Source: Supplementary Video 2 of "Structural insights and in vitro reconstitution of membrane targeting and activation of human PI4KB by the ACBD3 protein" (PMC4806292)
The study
The authors examine how PI4KB, a soluble kinase that makes the lipid PI4P, interacts with ACBD3, using purified proteins, model membranes and living COS-7 cells.

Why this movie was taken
It is one of a pair of live-cell experiments using rapamycin, a drug that makes FRB and FKBP tags bind each other. This one uses the point mutant H284A of the ACBD3 Q domain (the supplement's legend says H264A, but the frame label and main text say H284A); the other uses the wild-type Q domain. Three grey-scale confocal panels show the same field: left, AKAP1-FRB-CFP, an anchor on the outer mitochondrial membrane; middle, Q domain H284A-FKBP-mRFP; right, GFP-PI4KB. Cells are transiently transfected. The printed clock runs from 00:00 to 06:00 (min:s), 25 frames, about 15 s apart; a "+Rapamycin" label marks the drug. Scale not given.

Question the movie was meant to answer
Where are the mutant Q domain and PI4KB before and after rapamycin, and does either distribution change?

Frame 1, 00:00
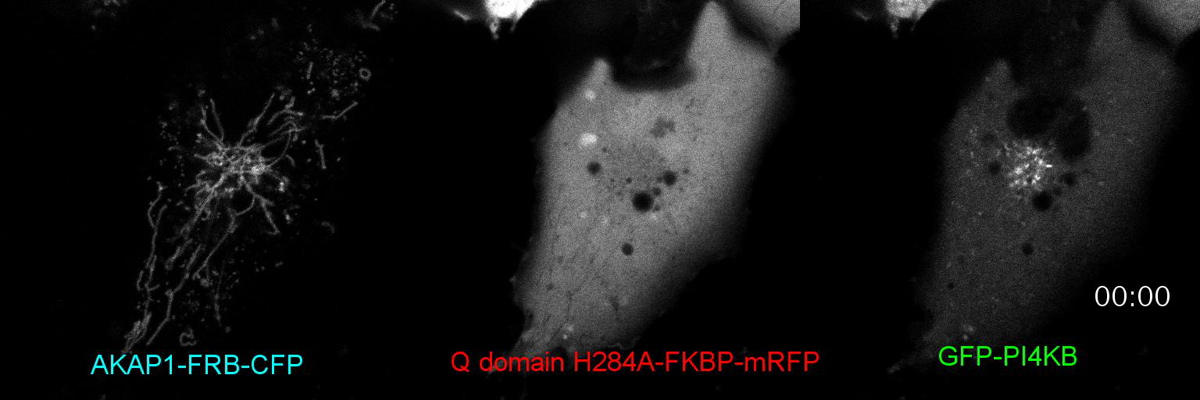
PI4KB is a soluble kinase that makes PI4P on Golgi membranes, where this lipid supports trafficking and lipid transfer. From other work, ACBD3 helps recruit it: the C-terminal part of ACBD3, the GOLD domain and the stretch just before it, holds the adaptor on the Golgi through giantin and golgin-45, either of which suffices (PMC7615549), while its Q domain binds the kinase. This experiment isolates the Q domain with the H284A change, presumably made to disrupt that binding, and will use rapamycin to tether it by FKBP to FRB on mitochondria. If the mutant can still hold PI4KB, the kinase should be dragged along; if not, only the Q domain should move.

No drug label is present yet, and the three proteins occupy different places. AKAP1 marks thread-like mitochondria radiating from beside the nucleus. The mutant Q domain fills the cytosol and also the nucleus, sparing a probable nucleolus; the fusion is probably small enough to pass nuclear pores. It is not enriched on the Golgi, as expected without the Golgi-binding part of ACBD3, and faint dark threads suggest that mitochondria exclude it. GFP-PI4KB is concentrated in a juxtanuclear, Golgi-like cluster, with a dimmer cytosolic pool, and is largely kept out of the nucleus. Endogenous ACBD3 probably helps hold it there. Round voids in both are probably vacuoles or lipid droplets.

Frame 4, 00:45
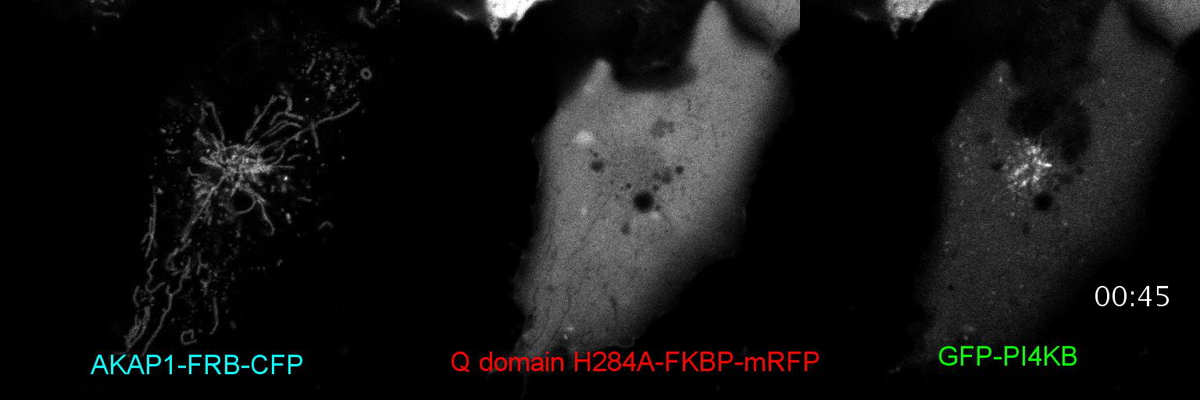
The cell stays in its untreated steady state: no drug label has appeared, and none of the three proteins has moved to a new compartment. The mutant Q domain remains diffuse through cytosol and nucleus, while GFP-PI4KB keeps its juxtanuclear, Golgi-like cluster. The bright elements in that cluster rearrange slightly between frames, probably as Golgi membranes shift and carriers move, with no net loss of kinase.

The organelles themselves are active. AKAP1-marked mitochondria bend and slide: within the first 15 seconds a peripheral one reaches farther toward the cell edge while its inner end appears to join an arm from beside the nucleus, and by 00:45 its tip has drawn back, probably hauled both ways by motors along microtubules. Another curls around the largest void. The fine dark threads in the Q-domain signal run where the long mitochondria lie, which supports the earlier idea that these organelles exclude the unbound protein. A smaller void moves haltingly toward the largest one, covering over a third of the distance between them and dimming on the way, probably as it shifts partly out of the focal plane during transport.

This gives the baseline: organelle movement alone does not gather either protein onto mitochondria.

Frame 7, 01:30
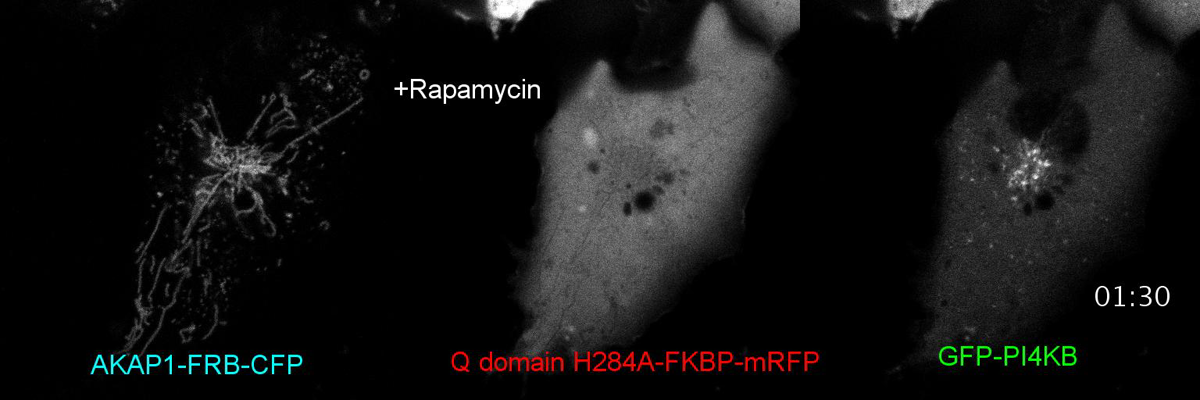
Rapamycin has now been added, with the label appearing at 01:00, but half a minute later it has not visibly tethered the mutant Q domain to mitochondria. The Q domain still fills cytosol and nucleus, and the fine dark threads along the long mitochondria persist instead of filling in and turning bright, as they should once FRB on the outer membrane captures FKBP. The few bright Q-domain patches were there before the drug and do not match the mitochondrial network, so they are not early capture.

A lag is plausible: rapamycin must mix through the medium, cross the plasma membrane and bridge FKBP to FRB, and the cell's own FKBP12 probably takes up some of the first molecules. A large free pool could also hide a little early binding.

GFP-PI4KB stays in its juxtanuclear, Golgi-like cluster, whose bright elements keep rearranging as before. With the Q domain not yet moved, this says nothing about whether H284A blocks kinase binding.

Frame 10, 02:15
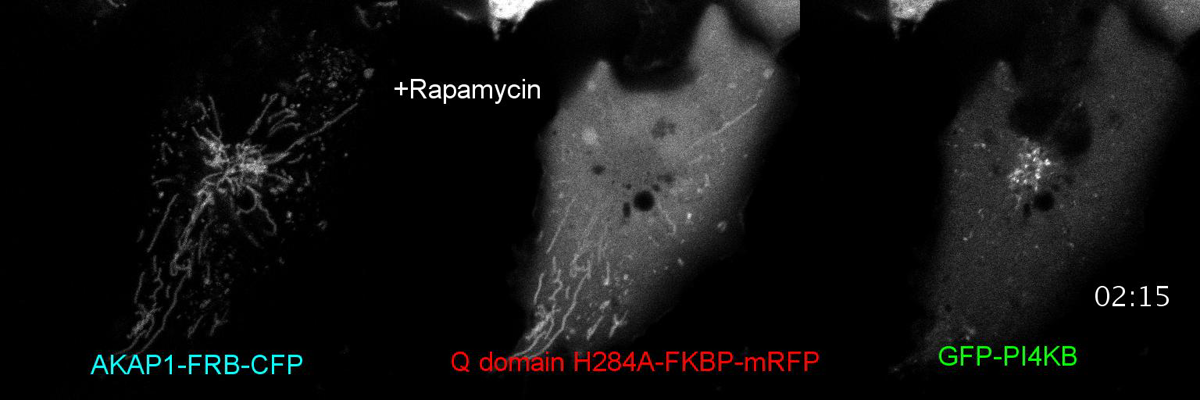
Rapamycin is now bridging FKBP to FRB, and the mutant Q domain is being captured on the outer mitochondrial membrane. The dark threads persist at 01:45 and are mostly lost at 02:00, but a brief focus shift then dims the thin parts of the cell in both Q-domain and kinase signals, so that loss alone is not evidence of capture. By 02:15, with focus restored, bright Q-domain threads and dots match AKAP1-marked mitochondria, so tethering becomes obvious within about 15 seconds, over a minute after the drug label.

Capture is uneven. Mitochondria in the narrow extension and near the cell edge light up first, while the dense juxtanuclear group barely stands out. Drug entering through the plasma membrane probably reaches thin peripheral regions sooner, although a thicker free pool near the nucleus could also mask binding there. Much Q domain remains diffuse in cytosol and nucleus.

GFP-PI4KB keeps its Golgi-like cluster and shows no clear mitochondrial threads. This is the first hint that the mutant carries little kinase, but recruitment is still incomplete.

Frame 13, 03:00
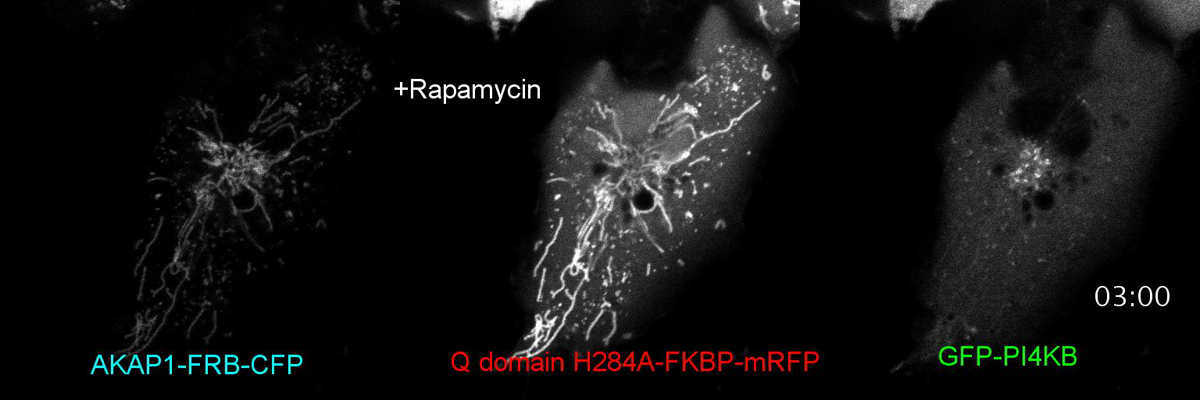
Rapamycin now drives the mutant Q domain onto nearly all the mitochondria in view, and the free cytosolic pool drains as it is captured. Peripheral mitochondria brighten most by 02:30. Those beside the nucleus and around the largest void follow, becoming prominent at 02:45 to 03:00. The AKAP1-rich centre still carries relatively little Q domain even as the cytosol dims, so the earlier idea of a masking free pool cannot fully explain its lag. Drug arriving from the edge fits, but so many FRB sites sharing a shrinking local supply could also slow filling.

The nucleus now stands out above the depleted cytosol, at about 1.7 times its level against 1.2 to 1.3 before the drug, probably because its Q domain must pass back through nuclear pores before it can meet FRB.

GFP-PI4KB keeps its Golgi-like cluster and diffuse cytosolic pool. A very faint excess of kinase signal begins to follow the loaded mitochondria, rising from about 7% to about 13% of the cytosolic level beside them while the Q domain becomes strongly enriched there. This is much better evidence that H284A weakens kinase binding, perhaps without abolishing it; the wild-type experiment is needed to show how much kinase an intact Q domain would carry along.

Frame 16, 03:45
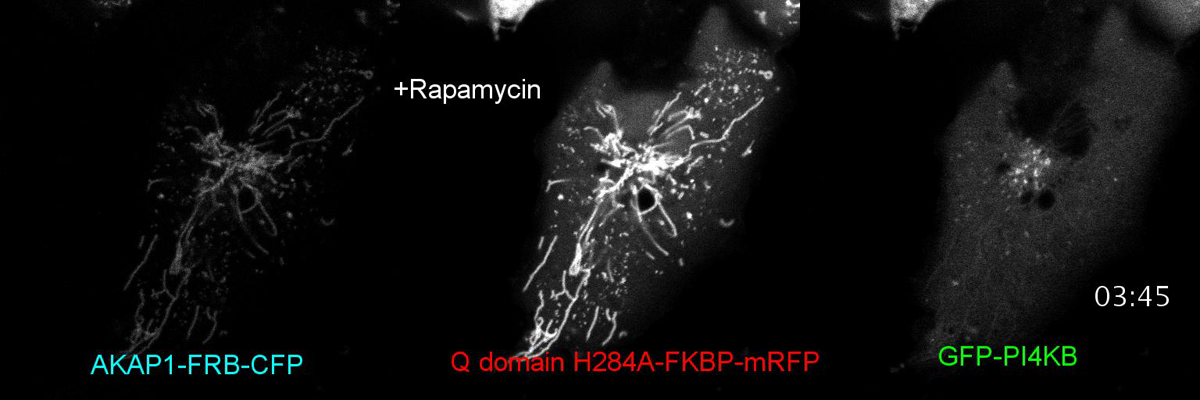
Rapamycin tethering now reaches the dense juxtanuclear mitochondria that had lagged. The flanks of this group gain mutant Q domain at 03:15, and by 03:45 its core is among the brightest parts of the network. AKAP1 signal does not rise there, so more anchor or crowding mitochondria cannot explain the gain. These FRB sites were competent all along, and their delay fits limited arrival of drug or free Q domain.

The cytosolic Q-domain pool dims further, and the nucleus dims too but lags behind, now holding about 1.8 times the cytosolic level. Nuclear Q domain is probably leaking out through the pores more slowly than mitochondria clear the cytosol; bleaching adds to the loss in both but should not by itself raise this ratio.

GFP-PI4KB still holds its Golgi-like cluster and diffuse pool. Very faint kinase threads now follow loaded mitochondria toward the narrow extension and across the nucleus, at about 15% above the adjacent cytosol; a faint line in the nuclear cleft was there before the drug. CFP bleed-through cannot cause the gain, because AKAP1-CFP falls meanwhile, so weak residual binding is probable. Even with the central mitochondria loaded beside the Golgi, the mutant draws only a trace of kinase across, strengthening the case that H284A weakens binding.

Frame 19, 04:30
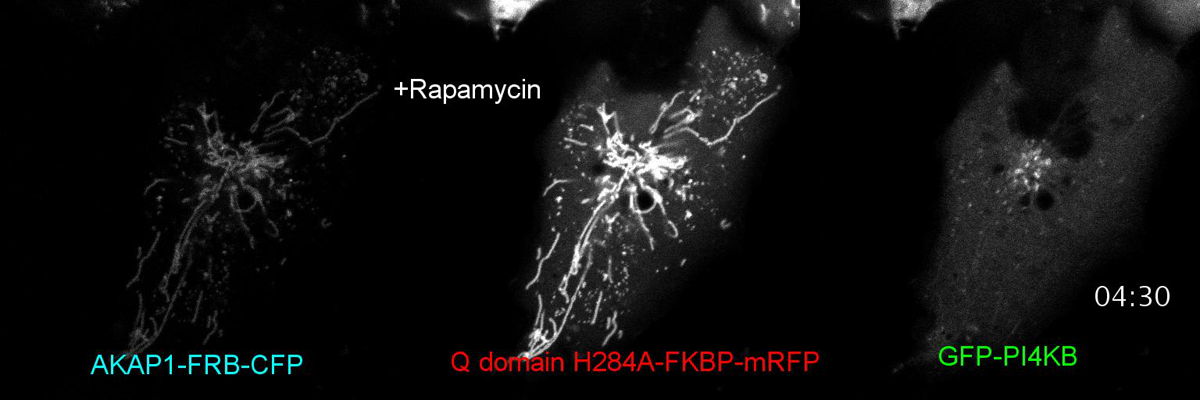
The rapamycin-driven move of the mutant Q domain is now approaching a plateau. Nearly every AKAP1-marked mitochondrion already carries it, including the dense juxtanuclear group, and the cytosolic pool barely changes further. The nucleus, however, still loses about a fifth of its signal between 03:45 and 04:30 and closes part of its gap with the cytosol, consistent with slow exit and capture outside, plus some bleaching. The free cytosolic Q domain is probably nearly used up, or any remainder lacks drug.

The loaded mitochondria stay mobile, so tethering has not visibly frozen them. One long mitochondrion slides toward the cell edge. Between 04:00 and 04:15 its inner end leaves the central group and touches an arched neighbour beside the nucleus. By 04:30 the two look continuous, which could be fusion or mere overlap.

GFP-PI4KB keeps its Golgi-like cluster, with only ongoing rearrangement. The very faint mitochondrial kinase signal stays near 15% above the adjacent cytosol overall, though a thin kinase line can now be followed along the long peripheral mitochondrion. Weak binding to the captured mutant is probable, but slow, progressive recruitment looks unlikely.

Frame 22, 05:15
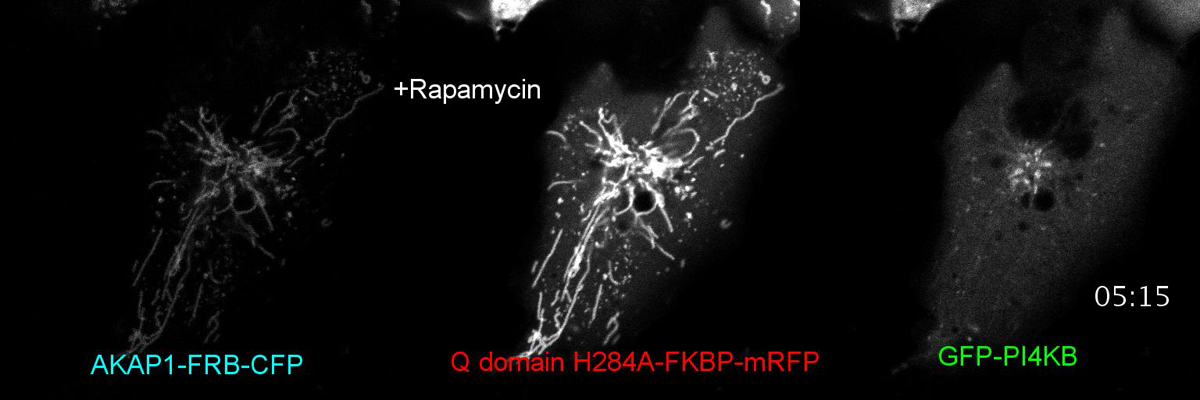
Mutant Q domain capture has essentially plateaued: AKAP1-marked mitochondria stay loaded and the residual cytosolic pool is steady, while the nucleus goes on losing signal and narrows to about 1.4 times the cytosol. Nuclear Q domain is probably still leaving through the pores; the cytosolic remainder may lack drug.

Mitochondria carrying this load keep remodelling. The arched mitochondrion beside the nucleus curls back by 04:45, leaving a gap from the long one that persists. Their apparent continuity at 04:30 was therefore probably contact or overlap, although brief fusion followed by fission cannot be excluded. By 05:15 one arm of the loop around the largest void has swung aside, probably as motors and cytoskeletal forces shift it.

GFP-PI4KB remains in the Golgi-like cluster, whose elements look more elongated by 05:15, probably through Golgi rearrangement. Intermingled mitochondria make weak local recruitment hard to exclude there. Elsewhere, the loaded mitochondria show only the same very faint kinase excess as before, including along the long peripheral one, so the captured mutant gathers no more kinase with time. That further supports binding that is weakened by H284A but perhaps not lost.

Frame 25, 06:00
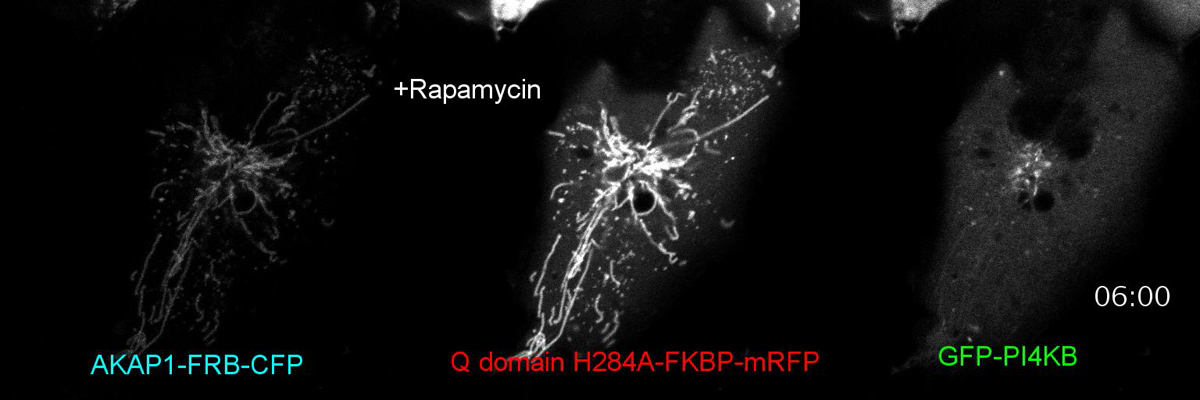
Rapamycin tethering holds at its plateau to the end of the recording. The mutant Q domain stays on AKAP1-marked mitochondria, with a small, steady residue in the cytosol. The nucleus drains a little further, until its level relative to the cytosol is back near the pre-drug value, as expected if the two pools are re-equilibrating through the pores.

The loaded mitochondria keep moving. Between 05:45 and 06:00 the long peripheral mitochondrion straightens and slides inward: its outer tip withdraws from the cell edge while its inner end again meets the arched one beside the nucleus. Motor pulling along a microtubule probably explains this; contact, overlap and fusion cannot be separated. Mitochondria again ring the largest void by 05:30, so the earlier swing of one arm was temporary.

GFP-PI4KB keeps its Golgi-like cluster, which only rearranges, and its cytosolic pool. The faint kinase excess along loaded mitochondria persists without growing, and is hard to make out on the straightened one. In this cell, then, rapamycin relocates the mutant but only a trace of PI4KB at most, as expected if H284A weakens binding. In the companion movie, the wild-type Q domain brings PI4KB clearly onto mitochondria, so the assay can move the kinase.

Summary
PI4KB makes PI4P at the Golgi. From other work, ACBD3 helps recruit it through its Q domain. Here rapamycin bridges FKBP on the H284A Q domain to FRB on AKAP1-marked mitochondria, testing whether the mutant carries the kinase along. Before the drug, the mutant fills cytosol and nucleus, while GFP-PI4KB occupies a juxtanuclear, Golgi-like cluster and a dimmer cytosolic pool. The drug label appears at 01:00, yet the mutant remains diffuse at 01:30. Mitochondrial capture becomes obvious by 02:15, first in peripheral mitochondria. By 03:00 most mitochondria are loaded while the cytosolic pool drains; the dense juxtanuclear group follows by 03:45. Capture plateaus around 04:15 to 04:30 and holds to 06:00, while the nucleus keeps draining. Loaded mitochondria keep moving. PI4KB stays in its cluster and cytosol; the cluster dims by under a tenth, no more than the cytosolic pool, so bleaching can account for it. Only a very faint kinase excess appears on mitochondria, rising with capture and flat after about 03:15 to 03:45.

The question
Before rapamycin (00:00 to 00:45), the mutant Q domain is diffuse in cytosol and nucleus, and PI4KB is Golgi-like and cytosolic. Afterwards the mutant moves to mitochondria (02:15 to 03:45, stable to 06:00). PI4KB does not visibly leave its juxtanuclear cluster, which persists at 03:00, 04:30 and 06:00. Its signal on mitochondria rises only from about 7% to 15% above the adjacent cytosol. In the companion wild-type movie the same measure goes from about zero to over 20%, and PI4KB becomes plain on mitochondria by about 03:15. The mutant's gain is thus roughly a third of the wild-type gain, so H284A strongly weakens recruitment in this assay but may not abolish it. Each movie shows essentially one cell, expression levels differ, and competition from endogenous ACBD3 or Golgi membranes could also hold the kinase back. PI4KB can also reach the Golgi without ACBD3, through C10orf76 (PMC10192306).

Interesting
First, peripheral mitochondria load before juxtanuclear ones (half-filled at about 02:15 at the far periphery and 03:00 at the centre), and the wild-type cell shows the same inward order. The timing is clear, the cause uncertain: drug entry from the edge, or many FRB sites sharing limited Q domain. Uncaging rapamycin uniformly and varying anchor level would separate these.

Second, the faint PI4KB threads (03:00 onward) follow loaded mitochondria in the extension, across the nucleus and along the long peripheral mitochondrion. Residual binding is probable, with moderate confidence: AKAP1-CFP falls as they appear, and the nucleus shows almost no matching signal even when full of mRFP, so neither tag's bleed-through readily explains the gain. Controls lacking GFP-PI4KB or the Q domain would settle it. Before the drug, PI4KB is diffuse in the wild-type cell but Golgi-like here, possibly because only the wild-type Q domain competes with endogenous ACBD3 for the kinase; more cells are needed.

Third, nuclear Q domain lags the cytosol: its nucleus-to-cytosol ratio climbs from about 1.25 to 1.8 (03:15 to 04:00), then returns to about 1.2 by 06:00. Slow export through pores followed by mitochondrial trapping fits, with moderate confidence, because bleaching lowers both pools but should not drive this ratio. Photoactivating nuclear Q domain and following its arrival on mitochondria would measure exit directly.

